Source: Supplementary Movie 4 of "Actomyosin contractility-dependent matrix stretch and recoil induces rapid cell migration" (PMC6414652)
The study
The authors electrospin dextran methacrylate fibres, coated with the adhesive peptide cRGD, over wells so that the fibre sheet hangs free of any rigid support. Cells cannot digest these fibres. Fibre alignment and stiffness are set independently, and the authors test how each affects the migration of single cells.

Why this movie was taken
Fluorescent microspheres were embedded in the fibres as position markers to follow matrix deformation near a moving cell. Untreated NIH3T3 mouse fibroblasts are filmed in aligned matrices of low, intermediate and high stiffness. Confocal fluorescence, 32x: fibres cyan, cell cytoplasm magenta, beads yellow. Clips play one after another, each labelled below the image; the first reads "Continuous-soft" and the last "Continuous-stiff" (the authors' name for a migration mode, plus stiffness). A clock is at top left, apparently hours:minutes; it reads 00:00 in the first frame and 01:05 in the last, and probably restarts with each clip. Scale bar 50 µm.

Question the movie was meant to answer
Do the fibre-embedded beads move as a cell migrates, and if so where, when and how far, at each matrix stiffness?

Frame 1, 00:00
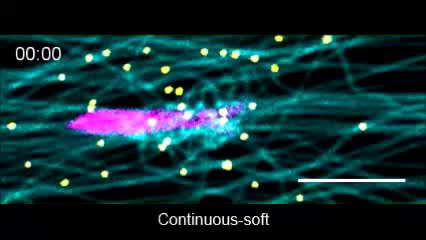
The system is one NIH3T3 fibroblast pulling on a suspended sheet of aligned dextran fibres. Its integrins can bind the cRGD coating, and actomyosin contraction transmits force through those adhesions. Because the fibres cannot be digested, the cell can rearrange this network only mechanically. Typically, a fibroblast extends a protrusion along a fibre, anchors it, contracts, and releases its rear. A soft fibre should stretch, bend or slide under such loads, while a stiff one should barely yield. The embedded beads will report this displacement, showing whether it is concentrated at one end of the cell, how far it spreads, and whether it is steady or comes in pulses.

In this soft matrix, the fibroblast is already polarised along the fibre axis, roughly 80 µm long, with a thick cytoplasmic body at one end and a thinner extension at the other. Fibres around the thin end are bright, crowded and curly, whereas those beyond its tip run fairly straight. The cell has probably gathered and buckled the fibres by earlier contraction, although local irregularity from spinning could contribute. Several beads lie on or beside this crowded region, with others farther away for comparison. One frame cannot reveal which end leads, or whether the matrix is under tension or permanently rearranged.

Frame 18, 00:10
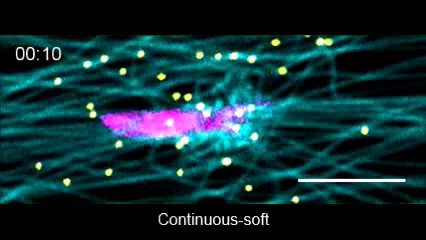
The fibroblast is migrating toward its thin end, so the crowded fibres sit under its front. The rear advances about 15 µm, mostly in the first five minutes, while the front gains roughly 10 µm, more gradually. This suggests that actomyosin contraction pulls the body forward as trailing adhesions slip or release.

The soft matrix travels with the cell: beads beside and within the body's outline shift about 8 µm forward, and one behind the rear moves about 5 µm the same way. Two beads at the rear's edge are first carried 2–4 µm forward, then fall back about 3 µm as the rear passes them, an early hint of fibres recoiling once the tail slides on. A bead near the leading tip barely moves, and the gap between it and the bead just behind closes from about 14 to 6 µm. Fibres are therefore being packed under the front, supporting the earlier idea of gathering by the cell. Flanking beads mostly drift 1–3 µm backward, some of it probably sample drift, so the forward motion beside the cell cannot be drift; the bead far ahead moves little. Whether this compression is elastic or lasting remains open.

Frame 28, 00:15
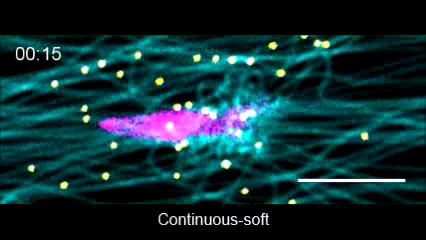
The fibroblast keeps drawing fibres toward its front, but its rear has almost stopped advancing. Flanking beads well outside the cell share a shift of about 1–1.5 µm backward and a similar amount sideways, probably sample drift.

Relative to those beads, several beads where the body meets the thin front move 2–4 µm forward, and the gap between two near the tip closes from about 5.5 to 4 µm, so compression continues there. Two beads beside the body also move 2–4 µm inward, placing them against the cell edge; contraction is probably drawing fibres in laterally as well as lengthwise. Cytoplasm extends a few micrometres farther forward.

The rear narrows to a point while the body bulges, suggesting that cytoplasm is shifting forward while the tail remains attached. Beads just behind it move about 1.5 µm backward beyond the drift, continuing their fall-back. Elastic recoil after some rear adhesions slipped is plausible, although adhesions are not labelled.

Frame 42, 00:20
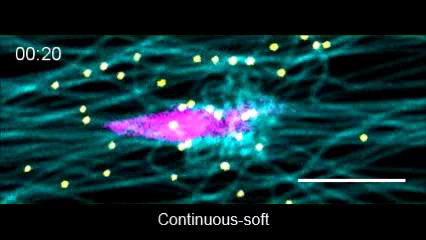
The fibroblast is moving forward again, with the matrix at its body coming along while its front stays almost fixed. The pointed rear advances about 2–2.5 µm, and beads beside and within the body's outline mostly shift about 2 µm the same way. Those under the thin front gain less than 1 µm, so fibres between body and front are squeezed a little further. Two beads on the body's edge also close up by about a fifth. Contraction between body and front probably drives this, with front adhesions holding against the packed fibres.

Beads just behind the rear stay put or slip back up to 1 µm while the tail advances. The tail is therefore retracting past local fibres, consistent with rear adhesions releasing, and the larger recoil of the last interval is not repeated.

Farther out, several beads on one flank move 1–2 µm backward, while many on the other stay still or edge forward. Uniform drift cannot explain that difference; uneven fibre coupling or slow rearrangement of the suspended sheet might. Cytoplasm at the leading tip becomes fainter, with no clear advance.

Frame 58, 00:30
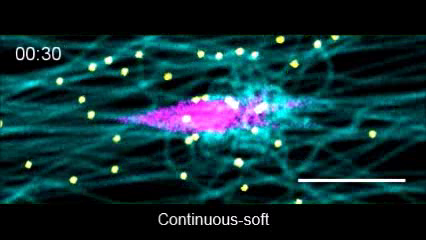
The fibroblast is extending its front again, and the packed matrix beneath it is no longer held in place. Many distant beads shift about 2 µm forward and 2 µm sideways, probably sample drift. Beyond that, thin cytoplasm reaches roughly 10 µm farther along the fibres, with a fainter second branch beside it, suggesting new protrusions finding adhesive tracks.

Beads in the body gain about 4 µm beyond drift, several of them mostly in the first five minutes, and the tail 3–4 µm. Beads under and beside the front now also advance 3–6 µm, so the body and the packed fibres travel largely together. Compression persists locally: two beads at the body's leading shoulder close from about 5 to 3.5 µm apart and gain about 3 µm on those ahead.

The crowded fibres on one side of the front spread and dim, while the bead far ahead moves about 2 µm forward beyond drift. Partial release of front adhesions, letting stretched fibres ahead recoil forward, could explain this, though pushing by the body or a focus change could contribute. Some of the packing may thus be elastic.

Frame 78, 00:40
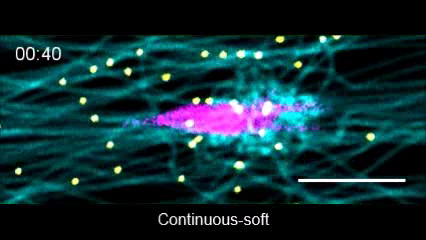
The fibroblast completes another step, reaching forward first and bringing its rear up after. In the first five minutes the upper front branch extends roughly 5 µm. Beads under the front advance about 1 µm while those in the body barely move. The tail tip withdraws about 5 µm, and two beads on one flank behind it jump about 3 µm backward. Local recoil after rear adhesions let go could explain this.

Over the next five minutes the dense rear of the body advances about 8 µm, leaving a faint, broken strand, probably a tail emptied of cytoplasm but still attached. Body beads move only about 2 µm, so the rear mostly slides past its fibres instead of carrying them.

Fibres brighten and crowd around both front branches, and the bead far ahead shifts almost 1 µm back toward the cell. The new protrusions have probably attached and begun pulling, so the loosening seen earlier looks like a brief slip in a repeating grip-and-gather process. Flank beads move unevenly, so shifts near 1 µm remain uncertain.

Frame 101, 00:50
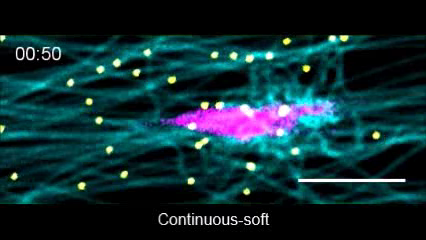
The fibroblast consolidates one leading branch and hauls the matrix forward, then brings up its rear. About 3–4 µm of forward shift is shared by most flanking beads and may be drift. Beyond that, beads at the base of the front advance 4–5 µm, in both five-minute steps, whereas body beads gain only 1–2 µm and the tip little more.

The bead far ahead lags by about 1 µm, so fibres are compressed between it and the advancing front. Behind the front beads, the earlier squeeze partly opens, by about 2 µm: the packed zone is moving with the cell, not staying as a permanent mark.

The lower branch fades while cytoplasm fills the upper one, probably because its adhesions won the competition for load. The rear bead falls back about 2 µm first; only afterwards does the dense rear advance 4–5 µm, leaving just a faint strand. Beads behind one flank also lag 4–5 µm, consistent with rear recoil, though uneven drift could contribute.

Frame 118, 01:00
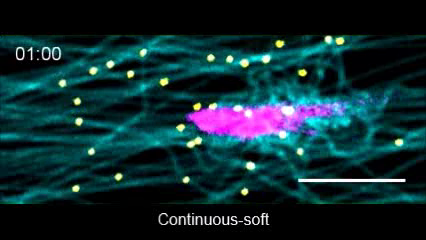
The fibroblast frees its rear, and the soft matrix springs back behind it. By 00:55 the tail strand is gone and the blunted dense rear has advanced about 8 µm, then it stalls. Most flanking beads shift 2–3 µm backward, possibly drift. Beyond that, two beads behind the tail recoil 6–7 µm, one mostly as the rear retracts and the other in both five-minute steps. This is the clearest sign yet of stretched fibres relaxing as rear adhesions let go.

Beads beneath the rear also fall back, while front beads gain 3–4 µm beyond drift. The pair at the leading shoulder separates from about 3 to 5.5 µm, so compression beneath the body can ease. The pair under the front stays only 2–3 µm apart, so the fibres there remain packed.

A faint cytoplasmic protrusion is already reaching well ahead of the dense front at 00:55, in the same step as the rear's release, and strengthens in the next. Only in that second step does the bead far ahead jump about 13 µm forward, while nearby fibres shift forward less and a taut bundle slackens into an arc. A fibre slipping from a front adhesion could explain this, although pushing by the protrusion or a change in focus could contribute.

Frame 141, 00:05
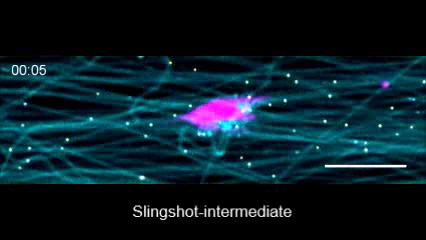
The last step in soft matrix shows the same fibroblast renewing its pull: cytoplasm fills the new protrusion, two beads at the body's edge close from about 5 to 3 µm apart, and the rear barely moves. The far bead advances another 2 µm, so the fibre ahead has not sprung back.

The clip then changes to a different cell in intermediate-stiffness fibres, labelled slingshot. This fibroblast starts compact, about 40 µm long, with bright, looped fibres bunched at its flank and front. Contraction has probably reeled these in, so this matrix still yields. Within five minutes the cell lengthens to about 55 µm, sending out two prongs, the longer gaining roughly 15 µm, while its blunt rear tapers to a point.

Many beads behind it shift 2–3 µm away, whereas most far ahead stay put, so uniform drift cannot explain this. A fibre loop beside the rear also loosens. Gathered fibres may be relaxing as the cell's grip eases, but it remains unclear whether a forward launch will follow.

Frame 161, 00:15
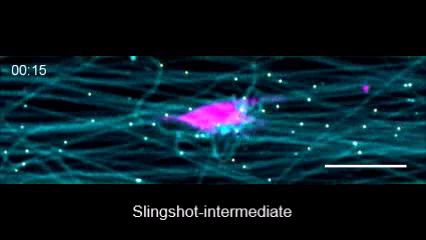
The fibroblast is reeling in fibres from far ahead while its body stays almost in place, so the system is loading, not launching. Many beads ahead move 8–14 µm toward the cell, roughly two-thirds of it in the first five minutes. Flank beads move only 3–5 µm the same way, so drift alone cannot explain this. Beads nearest the front also move just 4 µm, so fibres are being packed ahead of the cell. Actomyosin contraction acting through adhesions along the fine front prong is the likely cause.

Beads behind the rear first shift about 2–3 µm away, then return by about as much, so most gain little over the ten minutes. Only those nearest the tail end up slightly closer, and a pull on that side is possible but not yet clear. Meanwhile the tail extends about 10 µm rearward and the front prong, after dimming, reaches roughly 12 µm farther, perhaps gripping fresh fibre. One fibre loop at the flank opens into separate strands, so some gathered fibre is still rearranging. The earlier idea that the cell's grip was easing now looks wrong for the fibres ahead.

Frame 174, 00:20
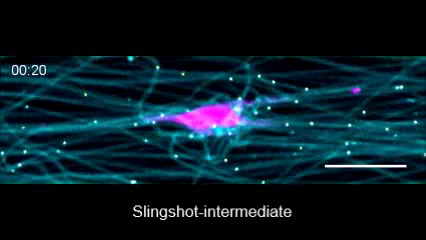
The fibroblast now pulls hard on both ends while its body barely moves relative to the flanking matrix, so it is still loading. Beads ahead shift 5–9 µm toward the cell, and those along the lower prong's fibres move most. Behind the cell, a bead beside the new tail tip moves about 3 µm forward and one farther back about 1.5 µm, although many flank beads shift 2–5 µm backward. A few dim beads ahead stay within about 1 µm, so that backward shift is probably the suspended sheet being drawn along, not stage drift. Opposite inward motion supports contraction between front and rear adhesions.

Three beads ahead, spread over nearly 40 µm, move about 9 µm with their spacing nearly unchanged, so the fibres there probably travel as a unit with little stretch. Beads nearer the front move only about 5 µm, so slack is still gathered close to the cell.

Cytoplasm extends roughly 12 µm rearward and 15 µm along the lower prong, and fibres converge on the tail in a straight bundle. The rear is probably anchored there, storing tension. No release or forward launch has occurred.

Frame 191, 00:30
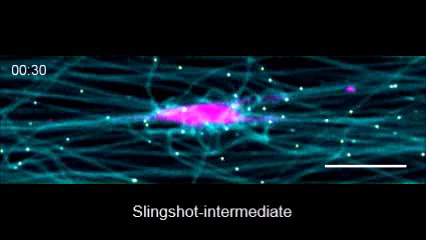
The fibroblast is tightening its two-ended grip, still without launching. Beads along the lower prong's fibres are drawn in by about 10–17 µm, more than half of it in the first five minutes. Beads behind the cell move forward by roughly 2–8 µm; one on the tail's fibres moves about 3 µm and then 4–5 µm. Flank beads mostly shift only 0–2 µm, so the inward motion from both sides far exceeds drift and supports contraction between opposing adhesions.

The lower fibres no longer travel as a unit. The bead nearest the cell gains only about 10 µm while the next gains 17, so their gap closes from about 15 to 8 µm: fibre is being packed at the prong's tip. Farther out, displacement falls with distance and spacings widen by 3–4 µm, suggesting that slack is being taken up or fibres are stretching. Curled fibres crowd beside the front prong, so some are also buckling.

Dense cytoplasm spreads about 10 µm into the tail while the front edge of the body stays put. The rear is therefore filling and gathering fibres, not just anchoring passively, which leaves the eventual direction of travel less certain than my "front" and "rear" imply.

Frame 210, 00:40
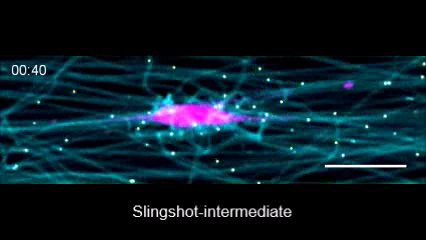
The fibroblast keeps loading between its tail and lower prong, but its upper prong now seems to lose grip. Flank beads shift about 2–4 µm rearward and the body moves similarly, while dim beads ahead hardly move, so the cell and its surrounding sheet are sliding toward the tail and no launch has begun. Beads on the lower prong's fibres move 4–11 µm toward the cell, mostly in the first five minutes. Beads on the tail's fibres advance 2–3 µm against that rearward shift, then stop. Inward pulling therefore continues but is slowing, perhaps as slack runs out and tension rises.

Beads around the upper prong first follow the cell, then spring forward 2–4 µm in the second step as that prong's cytoplasm fades. Partial adhesion release there, with elastic recoil, would explain the local reversal. The front meanwhile tapers into the lower prong.

Beads beneath the body shift 5–7 µm rearward, exceeding the flanks, and a bright tuft of fibre crumples at the rear shoulder. Contraction is probably buckling fibres there, strengthening the view that the tail gathers matrix too.

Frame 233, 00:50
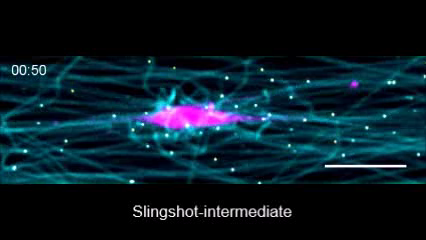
The fibroblast finishes letting go of its upper prong and is left stretched between its tail and lower prong, still without launching. Beads along the upper prong's fibres move 2–6 µm away from the cell, several of them mostly in the second five minutes. That prong's cytoplasm shortens toward a small knob on the body's shoulder, and a fibre beside it curls. Elastic recoil after adhesions slipped fits this, extending the partial release of the last interval.

Flank beads mostly stay within 1 µm, so there is little drift to correct for. Against them, the body and beads along it shift about 2–4 µm rearward, mostly in the first five minutes, before much of the upper recoil. The tail was therefore probably already out-pulling the front. Dense cytoplasm fills roughly 4–5 µm more of the tail, whose fibres still advance 1–3 µm.

Beads on the lower prong's fibres hardly move: one ahead of its tip is drawn in about 2.5 µm, those farther out by 1 µm or less, and the pair beside the prong stays or slips up to 2 µm outward. Pulling there is close to stalling, probably against tightening fibres.

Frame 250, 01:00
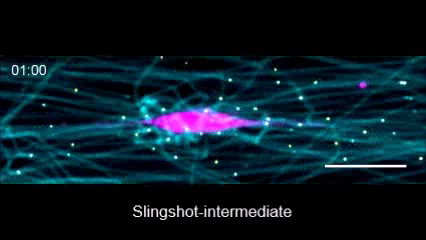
The fibroblast shifts its investment back toward the lower prong and starts to lose its hold at the rear shoulder, but it still has not launched. In the first five minutes, cytoplasm reaches well farther along that prong, while several beads on the upper prong's side move 3–6 µm away from the cell beyond the 2–3 µm shared by the flanks. The knob left from the upper prong then merges into the body, completing that withdrawal.

Lower-prong beads also slip outward by about 2–5 µm at first, largely with the sheet, then are drawn in again by 3–6 µm, more than the 2–3 µm seen elsewhere ahead. The net gain is at most 3 µm, so the prong is slipping and regripping on fibres that are already taut. Tail-fibre beads advance 3–4 µm in that second step, so the tail remains under load. Meanwhile the bright tuft springs roughly 10 µm rearward and coils beside the tail. Local adhesion release and elastic recoil are likely.

Cytoplasm also fills the prong's base as the tail base thins, although the body barely moves. The cell may be preparing to advance, but the tail is still attached.

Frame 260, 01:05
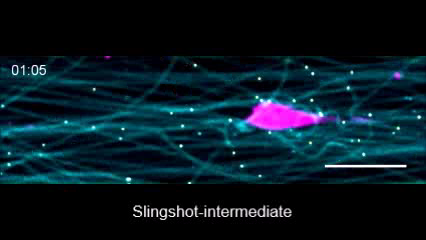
The fibroblast has launched: its rear lets go and stretched fibres ahead spring forward, carrying the cell along. Within one five-minute step the dense rear advances about 60 µm and the dense front about 45 µm, shortening the body from about 60 to 46 µm, and the attached tail is gone.

Matrix beads at the prong's base travel forward about 33 µm and ride with the cell, so most of the front's advance is ridden on fibre rather than crawled. Along the prong's fibres, displacement falls to about 22 µm farther ahead, and some flank beads move only about 11 µm. A few dim beads ahead stay in place, so stage shift cannot explain this. The gradient mirrors the earlier loading, as expected for elastic recoil.

Behind the cell, loops and tufts give way to straighter fibres, so much of the gathering was reversible. The likely trigger is sudden failure at the rear, with contraction shortening the body. Adhesions may have let go, or the tail may have torn: in another cell of this study, filmed with labelled paxillin, the tail snaps and leaves its adhesions on the recoiling fibres. Only faint specks lie along the old tail line here, which does not settle it. The lower prong did set the direction, settling my earlier doubt.

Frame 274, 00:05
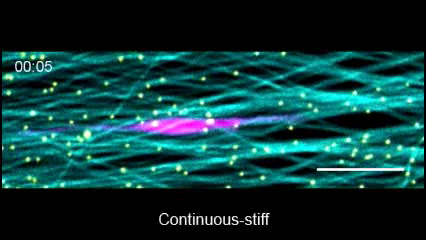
The movie now turns to a different fibroblast, in stiff fibres, and this cell advances slightly without measurably moving its matrix. It is stretched along the fibre axis, with a slender body about 60 µm long and thin processes at both ends, roughly 160 µm overall. The surrounding fibres run straight in taut-looking bundles, without the loops and crumpled tufts seen in the softer clips, so there is little sign of earlier gathering.

In the first five minutes, beads near the cell and far from it all shift by about 1.5 µm in the same direction, which is best read as sample drift. Beyond that, none stands out, even at the body's edge or front. Dense cytoplasm meanwhile moves about 3 µm into one process, whose faint tip reaches a similar distance farther. The cell is probably still contracting, but the stiff fibres barely yield, so it slides along them instead of reeling them in. One step cannot settle its direction of travel.

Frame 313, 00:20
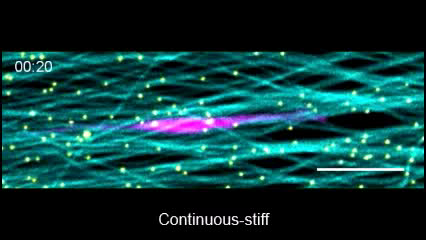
The fibroblast is extending a front process along the stiff fibres while its body stays put, and it still pulls no measurable slack from the matrix. The process lengthens by roughly 13 µm in 15 minutes, unevenly: about 5 µm, then little net gain, then about 7 µm. During the pause its tip broadens and divides near a fibre crossing, and the faint cytoplasm that then extends farther follows the edge of an open gap, not the rising fibre it first tracked. It is probably testing several adhesive tracks before committing to one.

Beads beside the body, along the process and far away all shift by about 0.5 µm or less, much alike, so drift explains them. Any traction is too small, or the fibres too stiff, to show here. Cytoplasm spreads into the base of the front process, but the dense rear does not advance. This makes that process the likelier leading end, though the thin opposite process persists.

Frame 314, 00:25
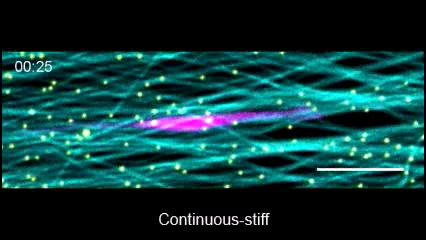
The fibroblast sends more cytoplasm into its front process while its exploratory tip draws back slightly, and the stiff matrix shows no response. Cytoplasm brightens along the whole upper edge of the process and into one arm of the fork at the fibre crossing, filling roughly 10 µm or more that was only faintly filled before. The process is therefore becoming a substantial front, probably because its adhesions along the fibres are holding.

The faint tip along the edge of the open gap withdraws by about 2–3 µm, and its end knob shrinks. It probably found too little adhesive fibre beside the gap to hold on, although a small change in focus could dim so thin an extension.

Beads at the fork, along the process, beside the body and far away all shift together by about 0.5–1 µm, which is drift. If adhesions slipped at the tip, they released no recoil large enough to see, unlike in the softer clips. The dense rear and thin rear process nearly hold position, so the cell is loading its front rather than advancing, and the earlier 13 µm gain is partly reversible.

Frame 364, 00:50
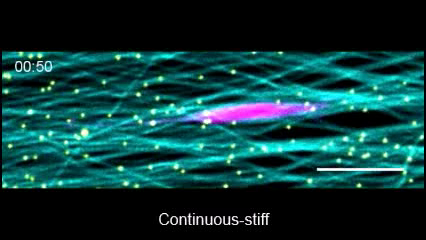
The fibroblast now migrates: its body glides about 35 µm into the process it built earlier, settling that process as the front. The dense rear advances in most steps, fastest between 00:30 and 00:40, while the bright tip gains only about 4 µm. The front adhesions at the fork have probably held, letting contraction push or pull the cytoplasm, and presumably the nucleus, forward along them. The tip keeps testing tracks meanwhile: cytoplasm reaches along the gap's edge again by 00:45, then leaves it, and by 00:50 the tip points up the thick bundle instead. Behind, a faint strand still marks the old tail, suggesting gradual rear release.

The stiff matrix stays essentially in place. Beads ahead, behind and far away shift together by about 1 µm, which is drift, and otherwise agree within about 0.1–0.2 µm per step, even where the body slides past them. The exception is local: two beads at the body's edge draw closer by about 1.5–2 µm across the cell's axis, well above that scatter, so the passing body probably bends nearby fibres slightly inward, although bright cytoplasm over one bead could bias its position. Unlike the intermediate clip, there is no forward ride or visible recoil: the cell crawls along nearly fixed fibres.

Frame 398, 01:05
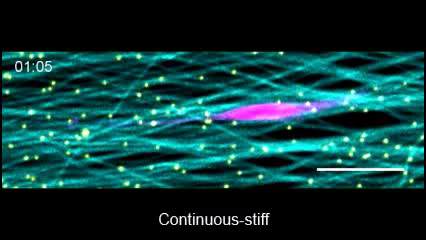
The fibroblast renews its front and then crawls after it, while the stiff matrix stays in register. In the first five minutes it gives ground, its faint tip pulling back about 5–7 µm while the body pauses. A thin process then extends about 12–15 µm in one step and faintly farther in the last, along the thick rising bundle above the open gap instead of the gap's edge, probably because the bundle offers more adhesive surface. The dense rear follows by about 4–7 µm in the second step and about 1 µm in the last, trailing a faint strand that is still present, so rear release looks gradual.

All beads shift together by about 1 µm back, then forward, which is drift. Beads uncovered by the departing rear largely keep their places; the pair squeezed at the body's edge stays close and reopens by less than 1 µm.

Across these three cells, soft fibres travelled with the cell and partly recoiled, intermediate fibres were loaded over long distances and then sprang forward at release, and stiff fibres served as nearly fixed tracks. Traction itself was not measured, so small bead motion does not mean weak pulling.

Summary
NIH3T3 fibroblasts probably pull on these fibres by actomyosin contraction through integrin–cRGD adhesions, and matrix yielding shapes how each cell advances.

In the soft clip, the cell advances in small, repeated steps from 00:00 to 01:05. Fibres are packed under its front and carried along, and some recoil behind its retracting rear, most clearly at 00:50–01:00.

In the intermediate clip, a different cell draws fibres in from ahead, and from about 00:15 also from behind, until 01:00, while its body barely advances. It loses its upper prong around 00:40–00:50. Between 01:00 and 01:05 the rear releases: dense cytoplasm moves forward about 45 µm at the front and 60 µm at the rear, with nearby fibres springing forward too.

In the stiff clip, a third cell extends, tests and fills a front process until 00:25, glides about 35 µm into it by 00:50, pulls its tip back briefly, then extends again along a thick bundle. Its fibres stay nearly fixed.

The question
Partly answered. In soft fibres, beads near the cell move a few micrometres per step throughout, some forward with the body and others backward behind the rear; one bead ahead jumps about 13 µm (00:55–01:00). In intermediate fibres, beads at both ends move inward, by up to 10–17 µm ahead of the cell in ten minutes (00:20–00:30) and 35–50 µm over the hour. Those on the lower prong's fibres then spring forward about 33 µm at the prong's base and 22–27 µm farther out, recovering half or more of what was drawn in. In stiff fibres, motion is mostly shared drift of 0.5–1.5 µm, beyond which most beads agree within about 0.1–0.2 µm, even during the 00:25–00:50 glide; a few at the body's edge move about 1 µm inward. The contrast is clear, but one cell per stiffness, differing migration modes (Supplementary Movie 2 labels an intermediate-stiffness cell continuous), drift and untracked depth prevent a general stiffness rule. Force was not measured.

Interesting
1. In soft fibres, the packed zone travels with the cell: two beads under the front close from 14 to 4 µm by 00:15 and stay 2–4 µm apart to the end, while the gap behind them shrinks until 00:30 and then reopens. The fibroblast may carry a compact, adhesive-rich foothold. I am confident that it persists, less of its function; whether it would relax is untested. Remove the cell and measure bead recovery; image paxillin to see whether adhesions concentrate there.

2. Before launch, the intermediate cell loses its upper prong and pulls fibres in at its tail too. Competing adhesions may set direction, with rear failure triggering release, by detachment or by tearing of the tail as in Supplementary Movie 6. The order is clear; the cause is a guess. Sever the tail or a prong by laser and track beads, with and without myosin inhibition.

3. In stiff fibres, the tip probes a gap edge and draws back (00:25), probes it again by 00:45, then leaves it for a thick bundle; between, the body glides while the bright tip gains only 4 µm. Fibre choice and body advance may be separate steps. Confidence is low from one cell. Vary bundle thickness and cRGD, and label nuclei and adhesions.

